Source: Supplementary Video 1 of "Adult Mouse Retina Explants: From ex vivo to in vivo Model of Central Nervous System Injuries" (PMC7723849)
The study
The authors culture small pieces of adult mouse retina on glass coated with poly-L-lysine and laminin, so that axons of retinal ganglion cells grow out of the tissue. They use the cultures to examine single mature axons, including growth cones, organelle transport and laser injury.

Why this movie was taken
Before laser experiments, a single isolated axon was chosen and its growth cone filmed to check the state of the axon. The caption mentions no laser cut. The paper says all live imaging used PTEN-deleted explants (with or without Thy1-YFP; which one here is not stated), about 2 weeks in culture. Illumination is DIC in grey levels, with no fluorescent marker. Single panel; the black corners are outside the image. The printed clock runs from 00:00 to 08:24, read as min:s, which fits the stated rate of one image every 2 s. Scale bar 10 µm.

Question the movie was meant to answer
How do the growth cone and the nearby axon of an adult retinal neuron look and behave over several minutes in culture?

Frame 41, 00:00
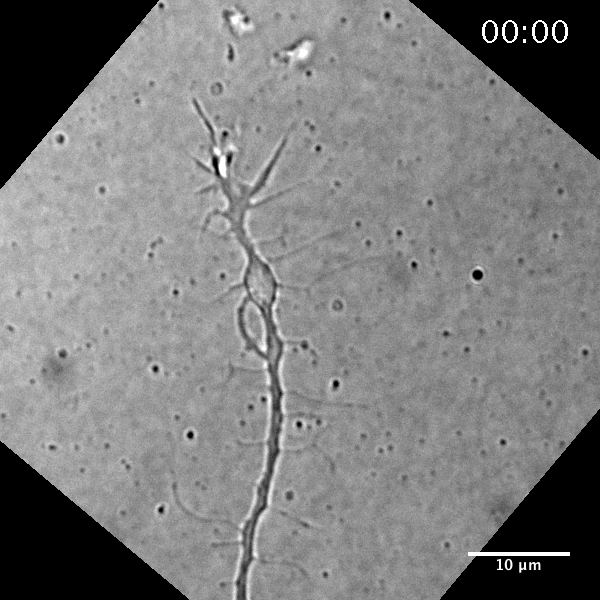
This is the tip of a regrowing axon from adult mouse retina, presumably a ganglion cell's, since those are the neurons whose axons leave the explant. Its shaft, about 1 µm thick, should hold the bundled microtubules along which motors carry membrane and organelles to the growth cone. There, in growth cones generally, actin polymerizes at the leading edge and flows rearward under myosin pull. Integrins gripping laminin turn that flow into traction, and microtubules invade the protrusions that hold. PTEN deletion raises PI3K–mTOR signalling, which restores some of the growth capacity adult neurons lose. The movie asks whether this machinery is running in a mature axon before any laser injury.

At the start the axon looks intact, with a continuous shaft and no chain of beads that would suggest degeneration. The growth cone is slender, with little spread lamellipodium, and divides into a few spikes; the longest, roughly 9 µm, is thick at its base and may be a filopodial bundle. Fine filopodia also line the shaft, so protrusion is not confined to the tip. Just behind the cone the axon widens into a single lens-shaped swelling with granular contents. Behind that, a thin strand bows away from the shaft and encloses an opening, perhaps a strand that separated or a side process that rejoined. The highly refractile body at the tip could be attached debris. One frame cannot show whether the cone is advancing, pausing or retracting.

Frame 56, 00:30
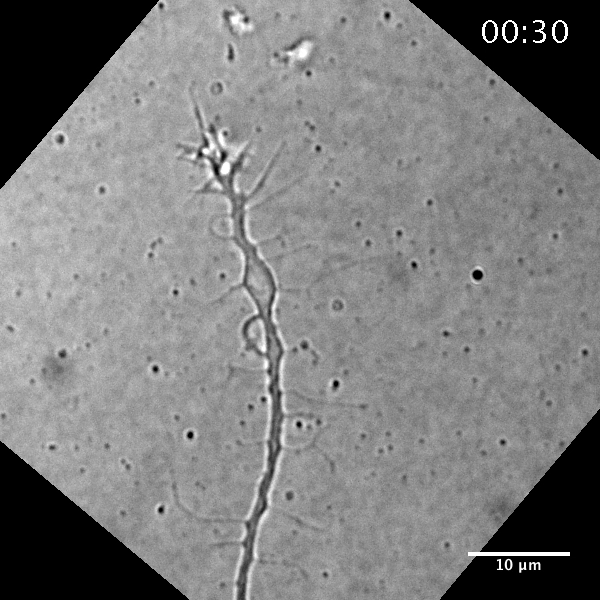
The growth cone is active: its tip remodels within seconds and opens into a compact fan of short spikes, while the leading spike reaches roughly 1 µm farther. The refractile material I called possible debris keeps changing shape and splits along the new protrusions, so it is more likely thick membrane ruffling or folding off the laminin, presumably driven by actin assembly.

Behind this front, the flared base of the cone narrows into a parallel-sided neck, and the thick side spike thins and shortens slightly. This resembles consolidation, in which growth cones generally lose peripheral actin as microtubules bundle into new shaft, though neither polymer is visible here. Protrusive activity thus shifts forward, but 30 s is too short to establish sustained advance.

The rear loop shrinks from about 6 to 3–4 µm, mostly in the last 10 s; its strand is probably zippering onto the shaft or retracting under tension. The shaft farther back stays continuous and nearly unchanged, so the remodelling is local.

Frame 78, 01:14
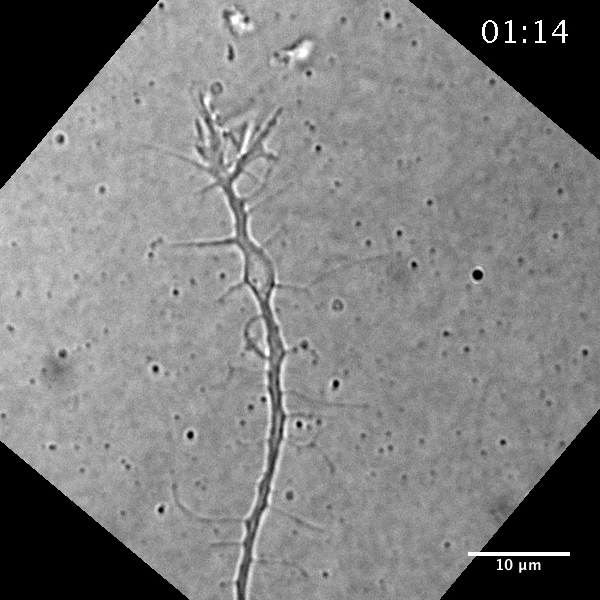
The growth cone spreads into a fork without clearly advancing. The compact ruffled mass flattens within about 15 s and separates into two main arms carrying fine filopodia. These arms now extend several micrometres beyond the former mass, yet the foremost reach has hardly changed and the fork stays near the old cone base. The growth cone may be probing several directions before one protrusion is stabilized; fresh refractile folding on one arm suggests incomplete adhesion.

Just behind it, a side spike folds back and becomes a thin veil along the neck, whose attachment shifts about 4–5 µm rearward in 30 s. It narrows and swings outward as a straight, roughly 6–7 µm filopodium. Rearward actin flow probably contributes, with sliding or re-extension adding to the movement. The neck can therefore still protrude, so consolidation is incomplete.

The rear loop re-expands to about 6 µm, then shrinks again, correcting my one-way zippering or retraction reading: its strand moves reversibly. The older shaft stays intact.

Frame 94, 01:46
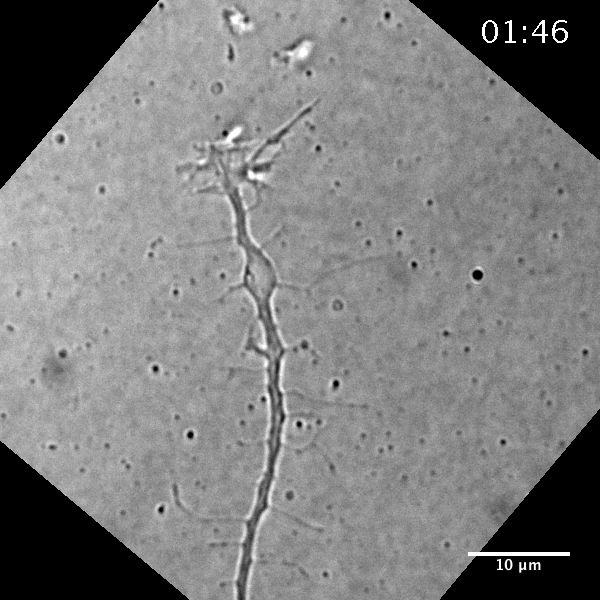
The growth cone now favours one side of its fork: one arm collapses while the other keeps extending. The losing arm stays upright until 01:40, then loses roughly 4–5 µm of reach within 6 s, leaving a highly refractile stub among short transverse spikes. In growth cones generally, rearward actin flow runs at only a few µm per minute, so simple retraction is too slow. The arm probably lost its grip on laminin and recoiled or folded upward under tension. The surviving arm straightens into a slender spike, reaches about 3 µm farther and swings sideways. This could begin a turn, but whether microtubules have entered it cannot be seen.

The neck filopodium becomes thin and faint by 01:30 without clearly shortening, suggesting that cytoplasm drained back or its core thinned while its tip stayed anchored. The rear loop narrows again, and the older shaft remains intact, so collapse is confined to one arm rather than signalling axon retraction.

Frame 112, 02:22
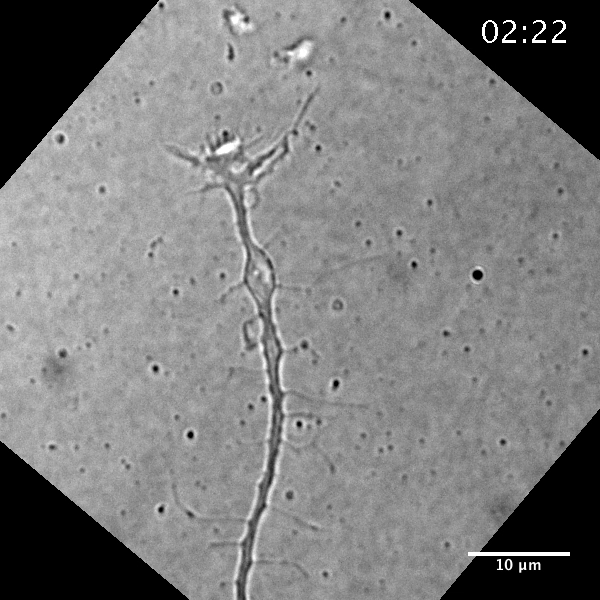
The growth cone has not committed to its surviving arm: new protrusion on the collapsed side rebuilds a fork, correcting my suggestion that one side had won. Folded membrane there gathers up until about 01:58, then a tapering spike emerges by 02:10 and a broader web spreads between the arms. This fits renewed actin assembly and adhesion after collapse. The opposite arm keeps its reach but kinks by 02:10, just where a neighbouring spike meets it, so that spike may be pulling it sideways while its tip stays anchored.

Part of the folded membrane leaves the cone rearward. From 01:58 a refractile fold stretches into a line along the neck and reaches the swelling by 02:04–02:06, covering about 6–7 µm at close to 1 µm per second as the neck straightens. The neck then clears from its front end and is largely clear by 02:16, and refractile material appears along the swelling's flank by 02:18–02:22. This is far faster than actin flow, so tension probably draws a loose fold or bundle backward. A tension pulse that briefly lifts the neck could add to it.

The long neck filopodium has disappeared, consistent with consolidation. The loop behind the swelling reopens, while the older shaft stays intact. The axon is exploring without net advance.

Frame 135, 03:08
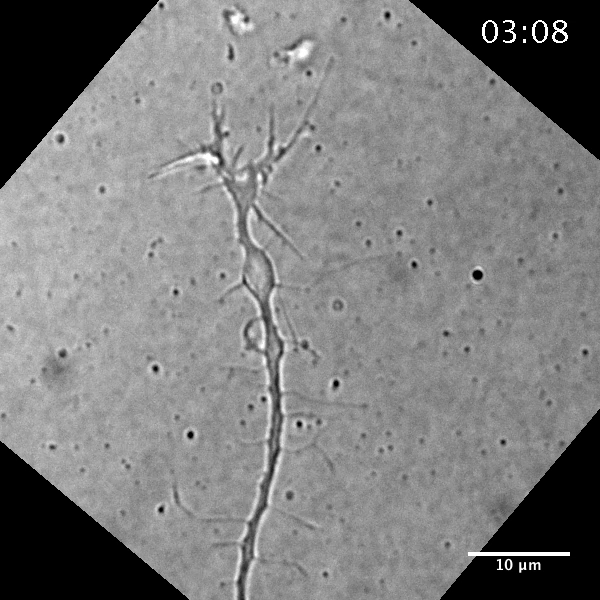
The growth cone keeps its fork while excess membrane is cleared rearward. The refractile fold at its front travels about 4–5 µm back and across to the neck between 02:22 and 02:44. By 02:52 a stiff spike projects where the fold ended up, later reaching 6–7 µm. At roughly 12 µm per minute this outpaces ordinary actin flow, about 5 µm per minute in sensory growth cones [PMC4713067]. In this study's Lifeact movie of another axon, actin-rich spots move rearward about as fast, so the fold is probably a poorly attached, actin-containing ruffle pulled back and partly re-extended as a filopodium.

Farther back, the refractile material that swept down the neck probably continues its journey: a dark ridge slides along the swelling's flank, and a spike emerges from its rear, lengthens and then thins. This supports a packet of membrane moving rearward, though an organelle remains possible.

The collapsed side builds a veined fan by 02:52, but after 03:00 its outer spike swings sideways about 6 µm within 8 s and folds, suggesting lost grip again. The opposite arm gains about 3 µm, only as a thin tip. The cone base has not advanced, and the older shaft remains intact.

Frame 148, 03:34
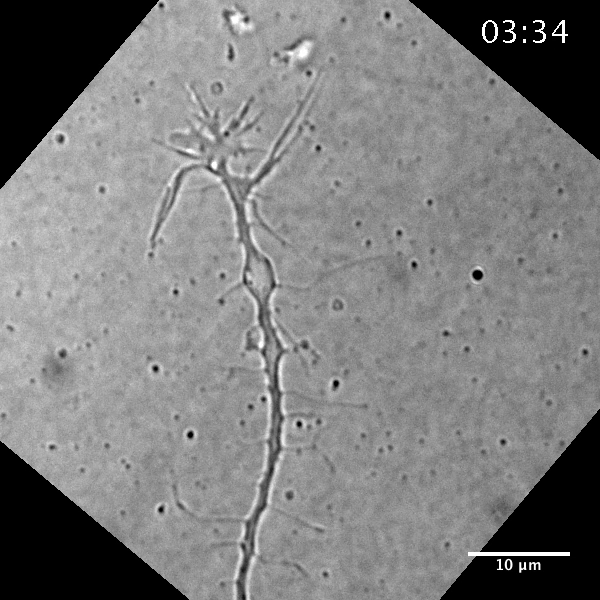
The growth cone turns the recent folding on its unstable side into its widest spread so far. Between 03:12 and 03:34, the refractile fold shrinks to a small spot while a webbed fan of radiating spikes, about 10 µm across, opens beside it. The folded membrane probably supplied part of this surface, with new actin assembly and adhesion spreading the rest.

The folded outer spike did not simply collapse, as I suggested at 03:08. It swings rearward about 3 µm in 4 s, forks, then reaches another 3–4 µm as its two strands draw together, bending back alongside the axon. The fast swing suggests slipping or tension; the slower phase fits protrusion.

On the opposite arm, the upright spike tilts outward and appears to merge with the long tip, which loses 1–2 µm of reach. The neck filopodium thins, and the rear loop narrows again. Probing in opposing directions still yields no advance of the cone base, and the shaft stays intact.

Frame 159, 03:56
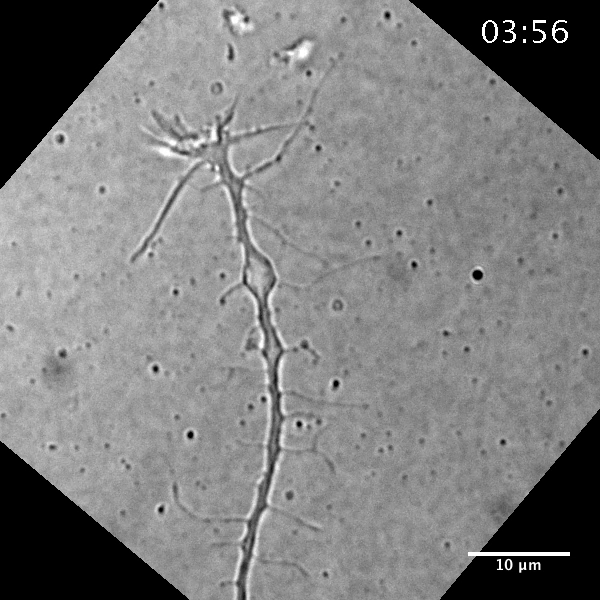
The growth cone folds up the fan it had just spread while shifting bulk toward that same side. From 03:42 the radiating spikes sweep outward and the web rolls into refractile folds, losing 2–3 µm of forward reach, probably because weak adhesions release under contractile pull. Yet the stem beneath the fan thickens and aligns with the neck as the opposite arm thins. Cytoplasm may be entering the stem, an early step toward engorgement, though microtubule entry cannot be seen.

One inner spike escapes the folding: it swings across the fork and grows from about 4 to 7 µm, reaching the opposite arm near its kink. Crossing and adhesion look alike here. That arm's paired strands join by 03:42, leaving a beaded process with a faint tip.

The rear-directed spike also becomes a single strand and loses its elbow, moving its tip 2–3 µm outward, partly through straightening. The neck filopodium lengthens about 3 µm while thinning, so thinning did not foretell its retraction. The older shaft remains intact.

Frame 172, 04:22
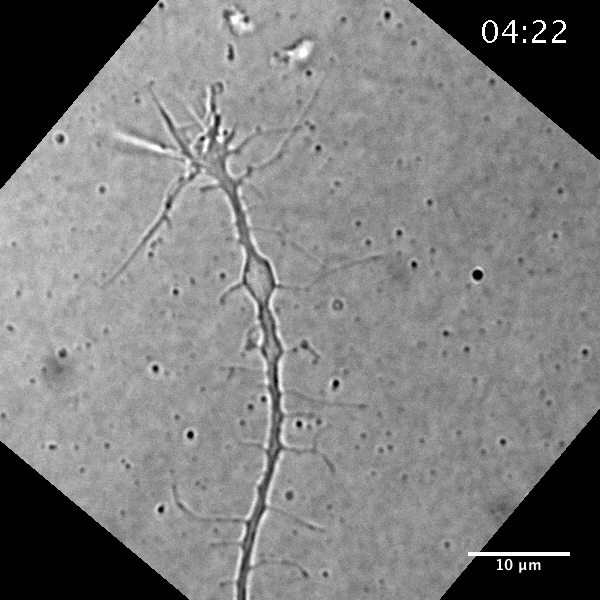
The growth cone unrolls its folded fan into separate long spikes. On the unstable side, a web still links two strands at 04:08, but they draw into one tapering spike by 04:18, ending about 3 µm farther forward. Its refractile neighbour lengthens by roughly 5 µm, tilts rearward, then swings forward after 04:14. Its blurred, very bright look suggests it is lifted off the laminin and pivoting freely. A central spike also stands up, about 6 µm long. Unfolded membrane plus actin assembly could supply this growth.

The rear-directed spike extends about 4 µm, mostly before 04:08, while thinning and briefly bowing, so material is probably being redistributed along it.

On the opposite side, the arm thins and its tip withdraws 2–3 µm. The crossing spike bows as its base shifts rearward while its far end holds, which favours adhesion over simple crossing. The stem beneath the spikes broadens into a wedge, supporting my engorgement idea, yet the fork has not advanced and the shaft remains intact.

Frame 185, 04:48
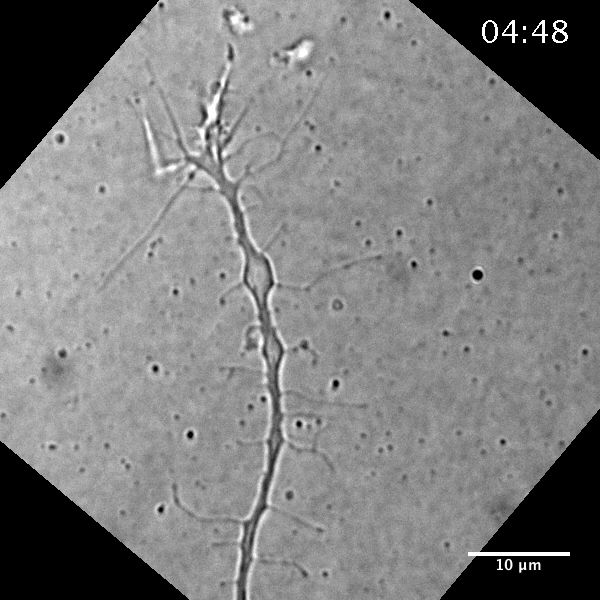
The growth cone releases stored membrane forward without yet advancing. The folded mass at its front stays compact until 04:44, then reaches about 3 µm farther within 4 s. Actin assembly alone would be too slow, so this is probably unfolding or recoil. The new tip appears to touch a particle that has not moved, but adhesion cannot be judged.

The blurred outer spike sharpens by 04:30, perhaps settling onto the laminin, then buckles. From 04:36 its elbow moves inward while its tip barely shifts; only later does the distal half swing forward into a V. Rearward pull on its base against a held tip could buckle it this way, so it was not pivoting freely throughout.

The rear-directed spike keeps its reach while its thick base thins and straightens, consistent with cytoplasm draining back. The crossing spike now closes an arch against the opposite arm, supporting adhesion. Beneath the fan, the wedge divides into two arms, weakening my engorgement idea. The fork base and older shaft hold steady.

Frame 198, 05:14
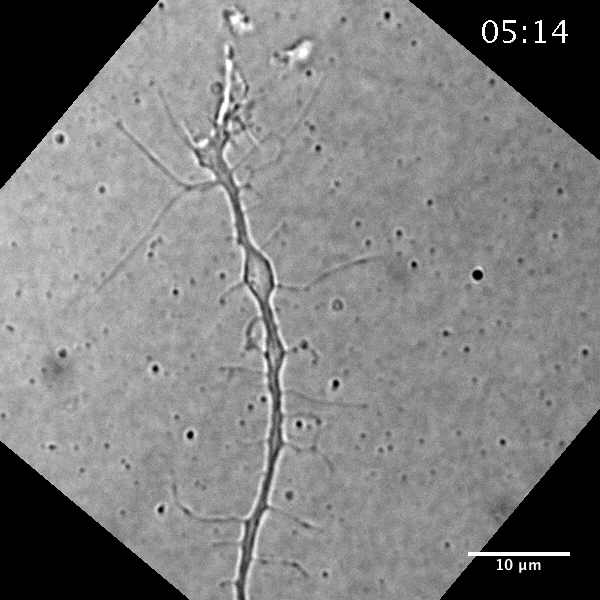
The growth cone makes its first convincing step toward advance: on the previously unstable side, the two arms draw together into one broad trunk. They lie side by side at 05:00, with a narrow gap between them, and by 05:06 the gap has closed, moving the fan's branch point roughly 3 µm forward. Arm adhesion plus cytoplasm entry could produce this, reviving the engorgement idea I weakened at 04:48. Lasting consolidation would need microtubules, which are not visible here. The opposite arm is now a thin side process.

The buckled outer spike opens from its V between 04:48 and 04:56, loses its refractile look, and its elbow slides about 3 µm to meet the rear-directed spike. The two now share one root, probably zippered under rearward pull, with the outer spike settled onto the laminin.

The front tip lets go of the particle it had reached: from about 04:56 it drops back, ending roughly 2 µm short by 05:02, then regains the particle by 05:10 and overlaps it at 05:14. Contact is therefore intermittent, not steady anchorage. The inner long spike loses 2–3 µm of reach. On the swelling's long filopodium, a faint bead slides about 2 µm toward the shaft while a second forms near the tip, so material also moves inward far from the cone. The older shaft stays intact.

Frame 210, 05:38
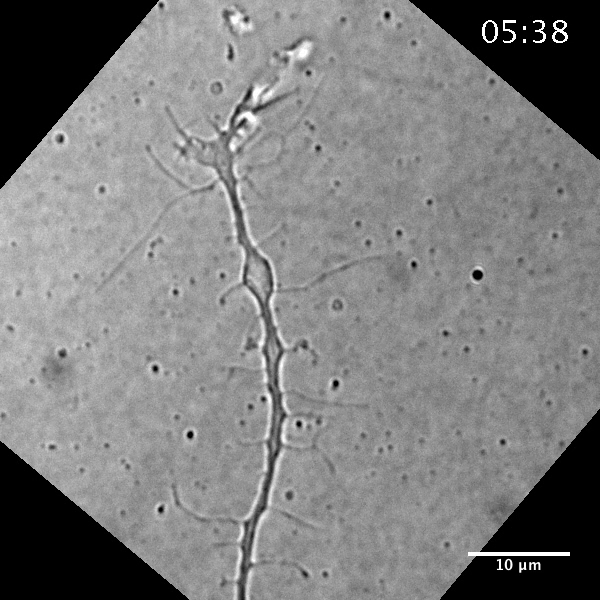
The growth cone loses its forward hold but keeps and widens the new trunk behind it. The front spike kinks by 05:22, then comes free by 05:24–05:26, leaving the particle it touched in place. The spike recoils and swings toward the opposite side, so the foremost reach falls by about 4 µm and the membrane gathers into refractile folds and stiff spikes. The regained contact lasted only some 15 s, so it was probably too weak to resist contractile pull.

On the other flank, small refractile folds flatten by 05:34 into a web joining the trunk to the inner spike, as if stored membrane were settling onto the laminin. With the trunk's forward position kept, this supports engorgement, though microtubule entry remains unseen.

The outer spike withdraws 3–4 µm while the rear-directed spike sharing its root barely changes, so retraction is controlled spike by spike. The crossing spike's arch and the older shaft persist: the axon is remodelling, not retracting.

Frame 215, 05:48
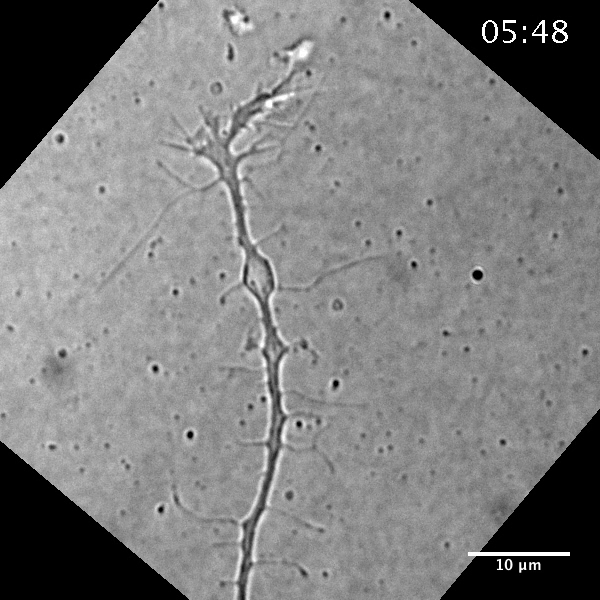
The growth cone rapidly redeploys the membrane gathered when its front spike recoiled, turning it into a new leading arm on the opposite side. The refractile folds draw out into a rod within about 4 s, then darken and flatten by 05:48 into a tapering arm with short spikes. Its thin tip extends to a stationary refractile body, along a faint strand already visible at 05:38. Such speed fits unfolding along a held strand better than actin assembly alone. Contact with the body is plausible, but traction on it is unproven.

Lower on the same flank, the folded loop opens, and by 05:44 a separate forked process about 4 µm long stands near the arch's root. The previously favoured side remains webbed, sprouting a sideways spike of roughly 3 µm while its outer spike withdraws another 1–2 µm.

The recoil at 05:38 was therefore a redirection, and the cone is forked again. Its base and the older shaft hold steady, so any turn remains uncommitted.

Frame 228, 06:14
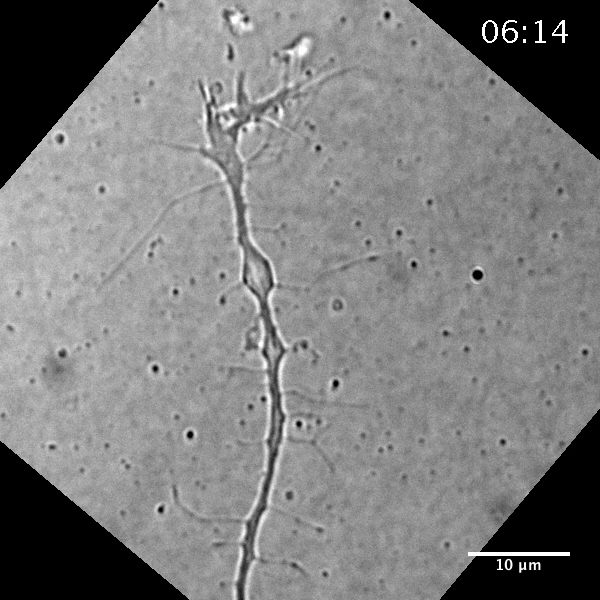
The growth cone is converting its front into thicker trunk while both branches keep exploring. By 06:00 the cone base fills in, and at the fork process's level it broadens from about 1.5 to 2.5 µm, so the wide region reaches nearly 2 µm farther forward. Cytoplasm is probably flowing in, which strengthens the engorgement reading; microtubule entry remains unseen.

On the webbed side, the short spikes gather into an upright arm reaching 2–3 µm farther forward. From 06:06 it becomes strongly refractile and folds fill the fork, suggesting membrane is lifting off the laminin again. The outer spike is gone by 06:00, yet its rear-directed partner persists, confirming spike-by-spike retraction.

The opposite arm splays, then consolidates and swings away from the refractile body, its thin tip passing several micrometres beyond. Fine strands still appear to span the gap, supporting the contact I called plausible at 05:48, though the main growth has bypassed it.

The swelling's long filopodium fades midway but keeps its distal segment, probably through thinning. The older shaft stays intact.

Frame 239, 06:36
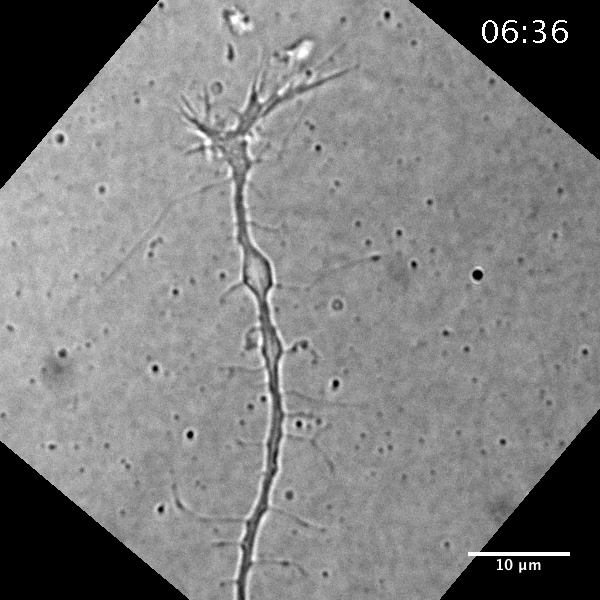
The growth cone gives up its grip on the webbed side's flank and reorganizes into a T, with both arms joined by one transverse band. From 06:18 to 06:24 the base of the sideways spike folds into highly refractile membrane and its shaft fades. The trunk there narrows from nearly 4 to about 2.5 µm, and the neck straightens, as expected if a sideways anchor pulling on it had released. The widening I read as strengthening engorgement was therefore partly loosely attached web, not lasting shaft.

The upright arm swings outward and splays into several spikes, losing 1–2 µm of forward reach. The folds in the fork clear, and by 06:28 a dark band links the arms, probably actin-rich and under tension from both sides.

The opposite arm gains bulk: its upright spike acquires a broad webbed base and reaches about 2 µm farther, while the long tip withdraws slightly. This may favour that side, but microtubule entry remains unseen.

On the swelling's long filopodium, two dark beads merge, and the merged bead moves outward about 3.5 µm in 8 s, stopping near the tip at 06:30. Steady rearward actin flow cannot carry a bead this way, so pressure, membrane tension or a motor is more likely. The rear-directed spike persists and the older shaft stays intact.

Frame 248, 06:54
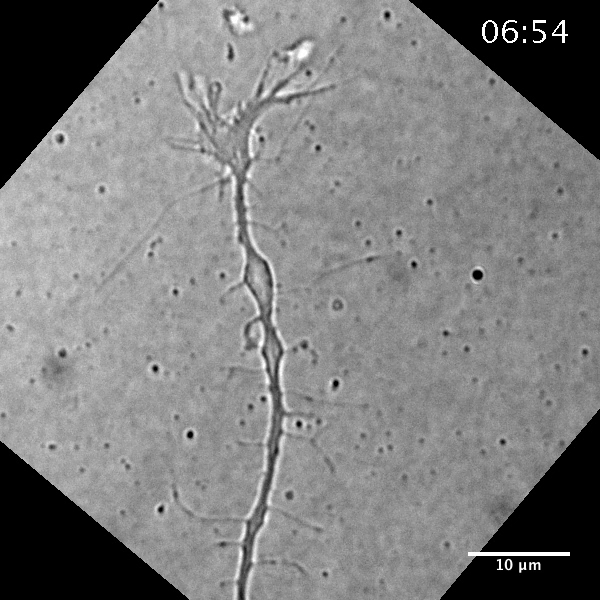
The growth cone turns its T into a broad, flat palm, probably by unfolding loose membrane and settling it back onto the laminin. The refractile folds on the previously released flank flatten within about 4 s, and the web then fills in by 06:48–06:52, erasing the transverse band. The loss of grip I described at 06:36 was thus quickly reversible. Paired sideways spikes regrow from this flank, reaching about 2 µm farther.

The arm on this side becomes highly refractile at 06:42–06:44, then swings upright and splits into pleated spikes, gaining almost 3 µm of forward reach. One now appears to end at a stationary round particle, so the apparent loop there need not be folded membrane.

The palm runs smoothly into the opposite arm, which still carries the most bulk. Its long tip swings rearward and withdraws slightly, while two other spikes tilt toward the stationary refractile body. That body does not move, so any pull on it remains unproven. Cytoplasm may be entering the palm, but the neck and older shaft show no advance.

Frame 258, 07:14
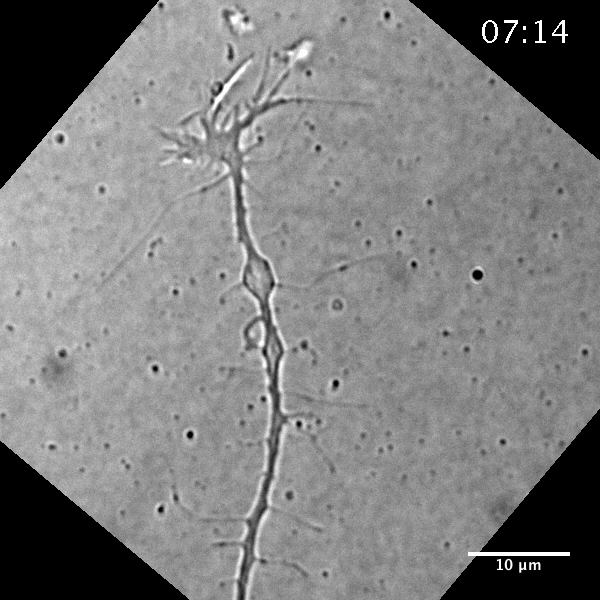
The growth cone shifts its bulk back to the previously released side, so the opposite arm, which I said carried most of it at 06:54, is losing its lead. That arm thins while its long tip extends about 4 µm as a faint filament, probably drawing on arm membrane as well as new actin. The palm retains a wide fan of sideways spikes on the other flank, though refractile folding there at 07:14 suggests grip is already weakening.

The upright pleated spikes gather by 07:04, then become a highly refractile rod that leans across the fork by 07:10, probably lifted off the laminin and pivoting. The round particle stays put as the rod moves, confirming it is not a membrane loop.

A short neck spike swings outward and merges with the rear-directed one, thickening its base, as in zippering. On the swelling's filopodium, a dark bead moves 2–3 µm toward the shaft and the faded middle reappears, supporting thinning rather than breakage. The swelling becomes shorter and rounder; the older shaft holds.

